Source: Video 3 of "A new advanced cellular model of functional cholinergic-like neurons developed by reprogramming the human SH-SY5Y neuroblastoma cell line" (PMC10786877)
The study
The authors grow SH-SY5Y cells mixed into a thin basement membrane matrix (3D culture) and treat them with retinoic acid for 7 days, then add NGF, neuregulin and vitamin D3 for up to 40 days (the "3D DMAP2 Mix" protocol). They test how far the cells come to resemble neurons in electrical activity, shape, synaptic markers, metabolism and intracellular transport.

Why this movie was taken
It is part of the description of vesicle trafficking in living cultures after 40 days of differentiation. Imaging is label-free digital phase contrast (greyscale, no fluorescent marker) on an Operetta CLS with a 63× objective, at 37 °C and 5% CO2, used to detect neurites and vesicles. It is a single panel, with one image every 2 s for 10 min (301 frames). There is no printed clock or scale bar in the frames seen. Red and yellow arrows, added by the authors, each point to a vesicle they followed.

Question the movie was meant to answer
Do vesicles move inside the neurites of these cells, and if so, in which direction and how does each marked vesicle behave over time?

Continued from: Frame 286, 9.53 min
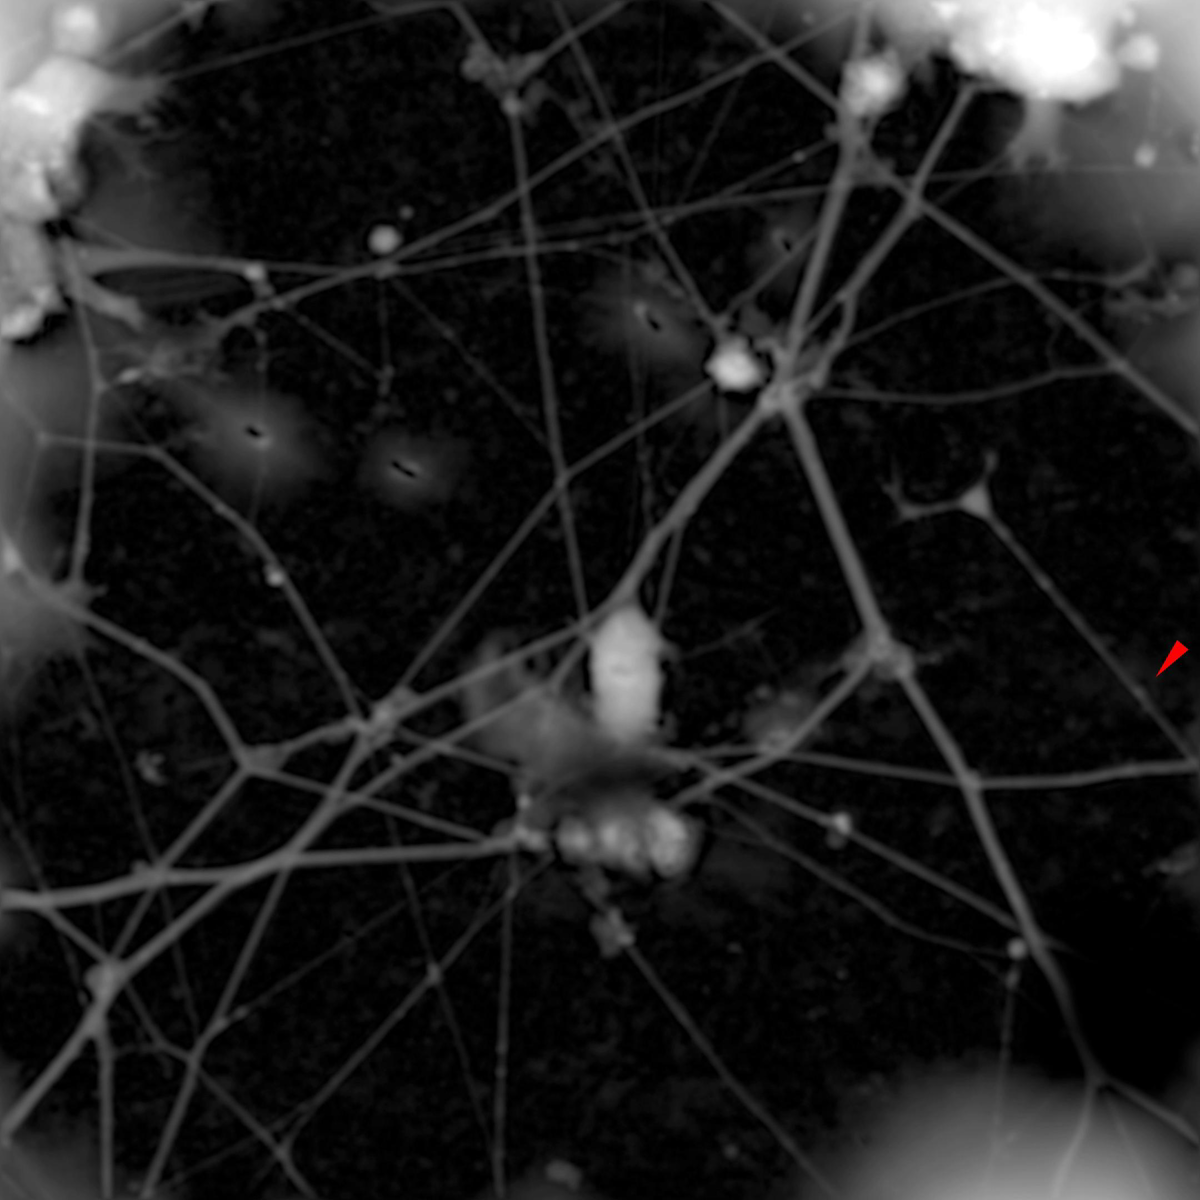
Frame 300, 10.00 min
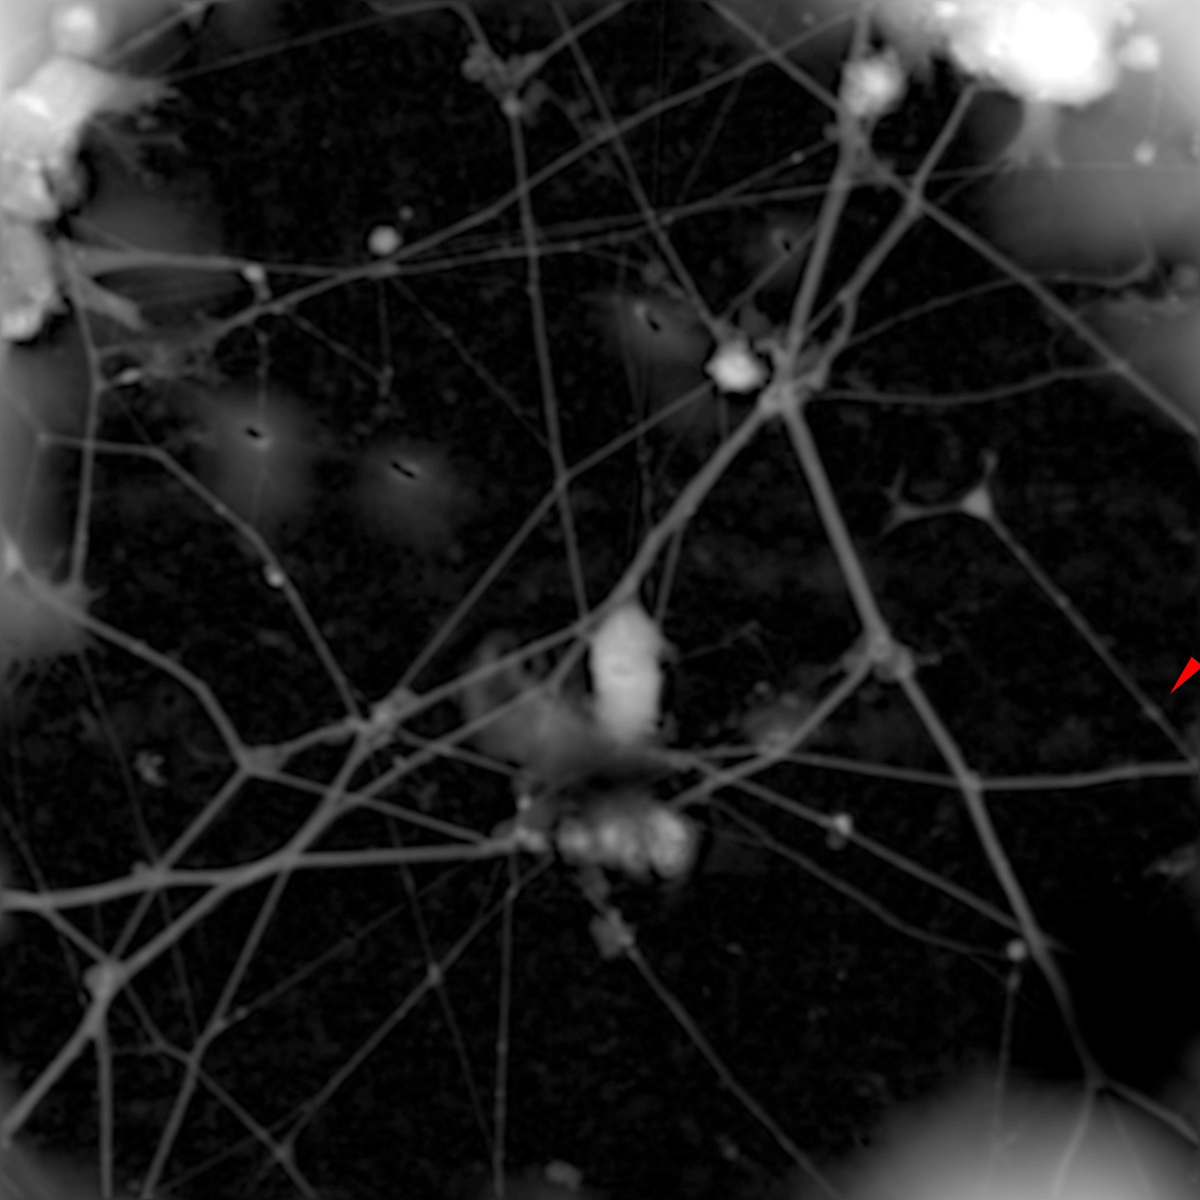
The red-arrowed vesicle ends the movie still moving down the shaft, away from the triangular ending. It advances fairly steadily until about 9.8 min, then slows. The second cargo, which left the ending at about 7.8 min, pauses and then makes another short run from about 9.75 min, ending well down the shaft behind the first. Two cargoes have thus followed the same path with their own timing of runs and pauses.

The body of the ending stays anchored while its lateral arm spreads at the end, with a thin upright filament and a new spur pointing the other way.

Over the whole movie, transport in these neurites goes both ways. On this shaft two cargoes move persistently away from the ending, and the yellow-arrowed one moved out, paused and returned to it. Below the central clump, another cargo reversed repeatedly. Which way is anterograde remains unsettled: the authors call the red-arrowed path anterograde, but the soma isn't seen and the ending's mobile arms would fit a growth cone, which would make it retrograde.

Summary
These 40-day SH-SY5Y cells keep a stable neurite scaffold while cargo moves inside several thin neurites and actin-rich edges remodel. The tracts and nodes hold their arrangement from 0 to 10 min apart from slight shared drift, probably because bundled microtubules, tension and matrix adhesion hold them. Transport is visible from the start: on the neurite with the triangular ending, a body covers nearly a cell-body length in about 18 s before 0.3 min. Other cargo moves below the central clump throughout, and another runs along the neurite below the left clump at 3.1–3.75 min. At about 4.9 min cargo leaves the triangular ending and splits at about 5.3 min into the two marked vesicles. The red-arrowed one creeps on, runs fast at 6.7–6.9 min, nearly stalls around 7.5 min, makes almost no net progress for about 40 s from 8.4 min, then moves on to the end. The ending's arms shorten, re-extend and, from about 7.3 min, send out an upright filament, with no net advance. Such stop-and-go movement fits dynein and kinesin acting with tethers and obstacles, as known from other systems, but no motor is identified here.

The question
Yes, vesicles move inside the neurites, and in both directions. The red-arrowed vesicle travels about two cell-body lengths, most of the visible shaft, with net movement away from the ending (5.08 to 10.00 min). The yellow-arrowed one moves out with it, pauses from about 5.3 min, reverses from about 5.7 min and is back at the ending by about 5.9 min. On the thin neurite below the central clump, a cargo repeatedly changes direction. The names of these directions are less certain. The authors call the red path anterograde and the yellow reversal a return toward the soma, which places the soma on the side of the ending. The movie shows no soma on this neurite, and the ending is small, with free, mobile arms like a growth cone; if it is one, the labels reverse.

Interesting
First, the ending releases cargo repeatedly. A second bead leaves it at about 7.8 min and follows the red-arrowed vesicle to well down the shaft by 10.00 min. The two speed up together near 8.3 min and stall together near 8.5 min while fixed swellings stay put, perhaps because they share a track or local conditions. I am confident of the movement but not of the coupling; LysoTracker or LC3 labelling would identify the cargo, and many kymographs would test whether such stalls coincide more than by chance.

Second, the polarity of this neurite decides the meaning of the movie. The ending probes for 10 min without advancing even while cargo leaves, as a paused growth cone might, yet the authors' labels imply a soma there. EB3 comets would reveal microtubule polarity, and a nuclear stain or a wider field would locate the soma.

Third, the edge below the upper-right clump widens from a thin projection at 0 min through a lobe to a spiky fan by 6.9–8.29 min. Some cells may keep motile, less differentiated edges. The widening is fairly secure because it shows in glow-free frames, but its cause is not; actin and neuronal markers would help.

